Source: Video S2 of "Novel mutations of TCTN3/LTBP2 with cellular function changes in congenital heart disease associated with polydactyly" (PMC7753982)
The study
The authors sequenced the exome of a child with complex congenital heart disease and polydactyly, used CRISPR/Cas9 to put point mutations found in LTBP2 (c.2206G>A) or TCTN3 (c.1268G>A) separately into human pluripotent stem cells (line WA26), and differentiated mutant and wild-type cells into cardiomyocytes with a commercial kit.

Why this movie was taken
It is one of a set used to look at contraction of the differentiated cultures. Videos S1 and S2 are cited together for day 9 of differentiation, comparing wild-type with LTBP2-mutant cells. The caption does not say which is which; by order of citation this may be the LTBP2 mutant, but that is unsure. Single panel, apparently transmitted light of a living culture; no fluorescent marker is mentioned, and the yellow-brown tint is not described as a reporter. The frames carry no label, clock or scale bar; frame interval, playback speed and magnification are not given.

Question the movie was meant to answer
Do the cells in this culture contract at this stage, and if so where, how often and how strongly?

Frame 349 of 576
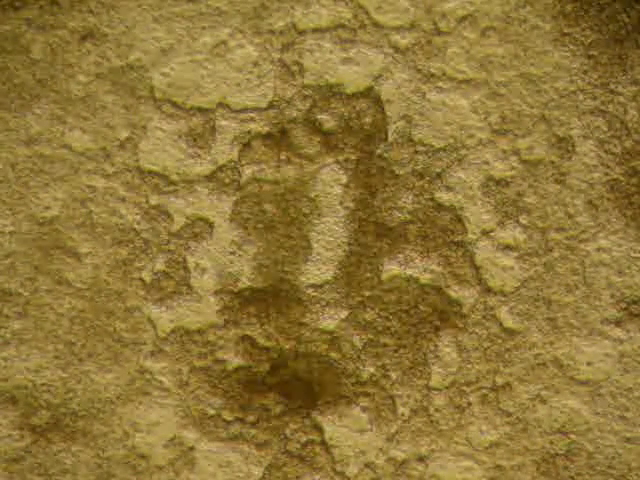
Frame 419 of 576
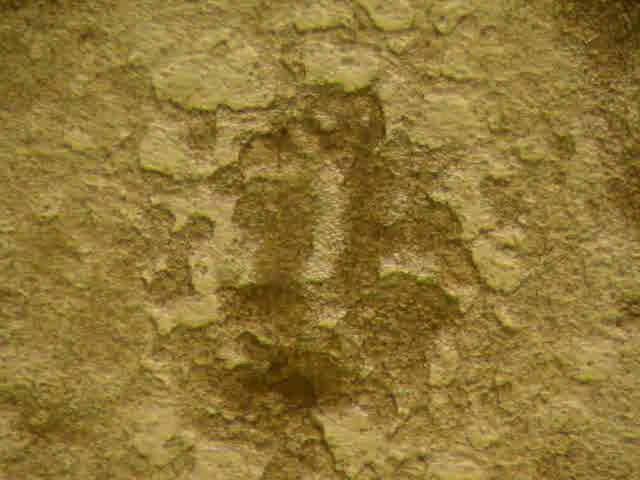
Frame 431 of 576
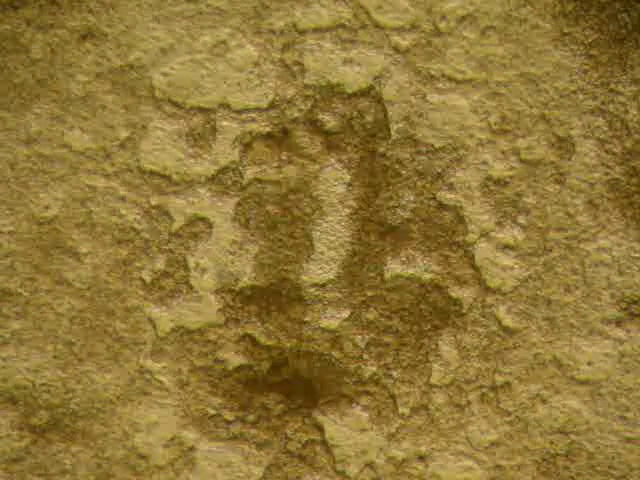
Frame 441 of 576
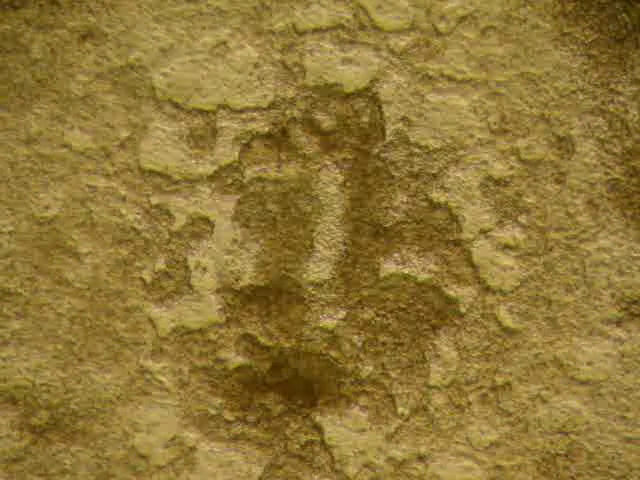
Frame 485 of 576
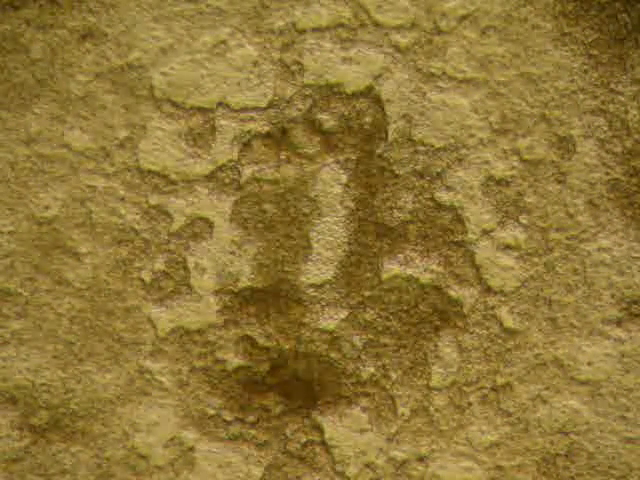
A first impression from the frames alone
A full extra beat starts before the previous one has relaxed, from the side that shortened early. Seen: the fourth beat peaks near frame 420. The right cord is then carried outward past its resting place at about frames 424 to 428 while the left cord is still pulled in, and a second full contraction peaks near 443, about 23 frames later against the usual spacing of about 108. Seen: the right begins again just as the left reaches its peak (about 423). Inference: a wave returning from late-activated left tissue into recovered right tissue (re-entry) fits this timing, and it followed the only beat with two almost simultaneous origins. A triggered discharge or early pacemaker firing fits equally well. Only one such event is recorded.

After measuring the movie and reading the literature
One early extra beat from the right edge
A patch of young lab-grown human heart tissue that beats about every 108 frames once beat twice about 22-24 frames apart, the second whole-tissue wave starting at the right-hand edge while the left side was still squeezed.

What cannot be tested comes first: the movie shows motion, not voltage, contains one event, and its genotype and clock are unknown. The cause of the extra beat is therefore open.

What is seen is firm. After removing zoom drift, five beat peaks are recorded: 98, 206, 314, 419 and 443; a sixth beat is cut off. Four are about 108 frames apart and one, at 443, is extra. Beats 1 and 2 start at the bottom of the field. In beat 3 the right edge leads. In beat 4 bottom and right fire one frame apart, 401.6 and 402.6.

The extra beat begins at the right edge (half-rise 424.7) while the left is still contracted, and reaches 7 of 7 tracked sites, ending at the far left (441.8). Mean displacement never drops below 1.33 px between the two peaks. Overall excursion matches other beats, though local shortening is lower at 4 sites and higher at 3. A kymograph shows two successive right-to-left bands. Splicing, repeated segments, zoom and recoil of a single contraction were tested and rejected.

The first reader's observation therefore holds; its preferred mechanism, a wave returning from late left tissue, is not supported. No returning band is visible, the middle re-shortens after the right edge, and the right edge starts weakly at 418-421, when the far left is only just activating. Speed alone does not settle it, because the extra front itself crosses the right strip at about 50 px/frame.

I weakly favour an early local discharge of the right-edge region (55%). Against this, the extra front spreads over the right strip faster than in beats 3 and 4 (4.6-5.0 against 6.2-9.2 frames at all five thresholds), unlike a point source. A lower starting place seen at the weakest threshold disappears at stricter ones. A concealed circuit at or beyond the margin remains possible. Stretch preceded the event, but two larger stretches triggered nothing.

The bottom focus next fires 164 frames after its previous beat, less than two cycles, consistent with resetting, again from one event.

No extra beat appears in S1, S3 or S4 (13, 21 and 5 beats). The paper reports only rates. The nearest opened paper, PMC4452796, shows shifting origins and spontaneous re-entry in rat monolayers; human sheets with premature beats are known in low potassium. What remains new is one more example. The practical point is that short clips used for rate counts can contain paired beats and changes of origin.

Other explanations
1. Return wave from late-activated left tissue through the visible middle (the first reader's re-entry as worded): 0 of 1 event shows a returning band, and the middle re-activates after the right edge. About 4%. Limit: contraction is a delayed proxy and could miss a wave that causes little shortening.
2. Re-entry or reflection via a poorly contracting route at, below or outside the right margin. For: faster, broader front, weakly lower first shortening; slightly slower right middle to right cord step, 10.6 against 8.8 frames in beat 3; beat 4 was a fusion. Against: no active tissue seen beyond x about 560. Not excludable; about 31%.
3. Stretch-triggered beat: edge stretch +2.1% just before re-firing, but +2.9% in beat 3 and +2.7% after the extra beat triggered nothing (2 of 3 large stretches without an extra beat). As sole cause about 4%; as contributor untested.
4. Multiphasic recoil of one contraction: the whole shortening sequence repeats at 7 of 7 sites; about 1%.
5. Splice, repeated segment, zoom or focus artefact: tested and rejected; about 1%.
6. Fixed-interval second pacemaker (parasystole): right activations 108.4, 99.6, 108.0, 22.1 frames apart, then none for about 150; does not fit a fixed cycle. A modulated one cannot be tested on so few beats; about 4%.

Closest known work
Nearest, opened: PMC4452796, calcium mapping of neonatal rat cardiomyocyte monolayers: mostly ectopic activity from spatially restricted origins, shifting initiation sites, and spontaneous re-entry on glass. Same: competing origins in unpaced culture. Differs: rat, calcium, sustained re-entry rather than one extra beat. What is left as new here is only one example, in day-9 human culture by contraction alone, of an early extra beat following a fusion of two origins.
Opened: PMC8920264 and PMC9135279, pacemaker regions jump between sites in stem-cell-derived (PMC8920264) or cultured cardiomyocytes on electrode arrays; no short-coupled extra beat in passages read.
Opened: PMC8685904, human stem-cell-derived sheets: premature action potentials "likely reflected triggered activity" and induced spiral re-entry in low potassium, with pacing; differs by treatment.
Opened: PMC12900431, phase resetting of hiPSC-cardiomyocyte spheroids and parasystole models; relevant to the pause.
Opened: PMC9299844, multiphasic contraction on rigid surfaces despite identical action potentials; the main mechanical rival, but here the whole wave repeats.
Search listing only, not opened: PMC7070090, PMC5715012 (re-entry in hiPSC tissue rings and sheets).
Reading was by keyword passages, so absence from these papers is not proven.

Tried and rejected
Whole-frame difference traces: dominated by zoom drift before frame 290. Parallel flow failed on memory, rerun serially. Displacement templates: the extra beat matches beat 3 best (r=0.81) and beat 4 next (0.75), beats 1 and 2 worst (0.45-0.46); a check. Isochrones: automatic beat-4 map picked up the extra beat at the right edge, and its correlations (0.38, 0.18) are not used; beat 3 against extra beat gives r=0.61, only moderate. Origin shift of the extra beat: threshold-dependent, gone at stricter thresholds; its faster spread survives -0.6 to -2.5%. Earlier claims dropped: "undiminished at every site" (lower at 4 of 7) and "a return would be too fast" as a stand-alone argument.

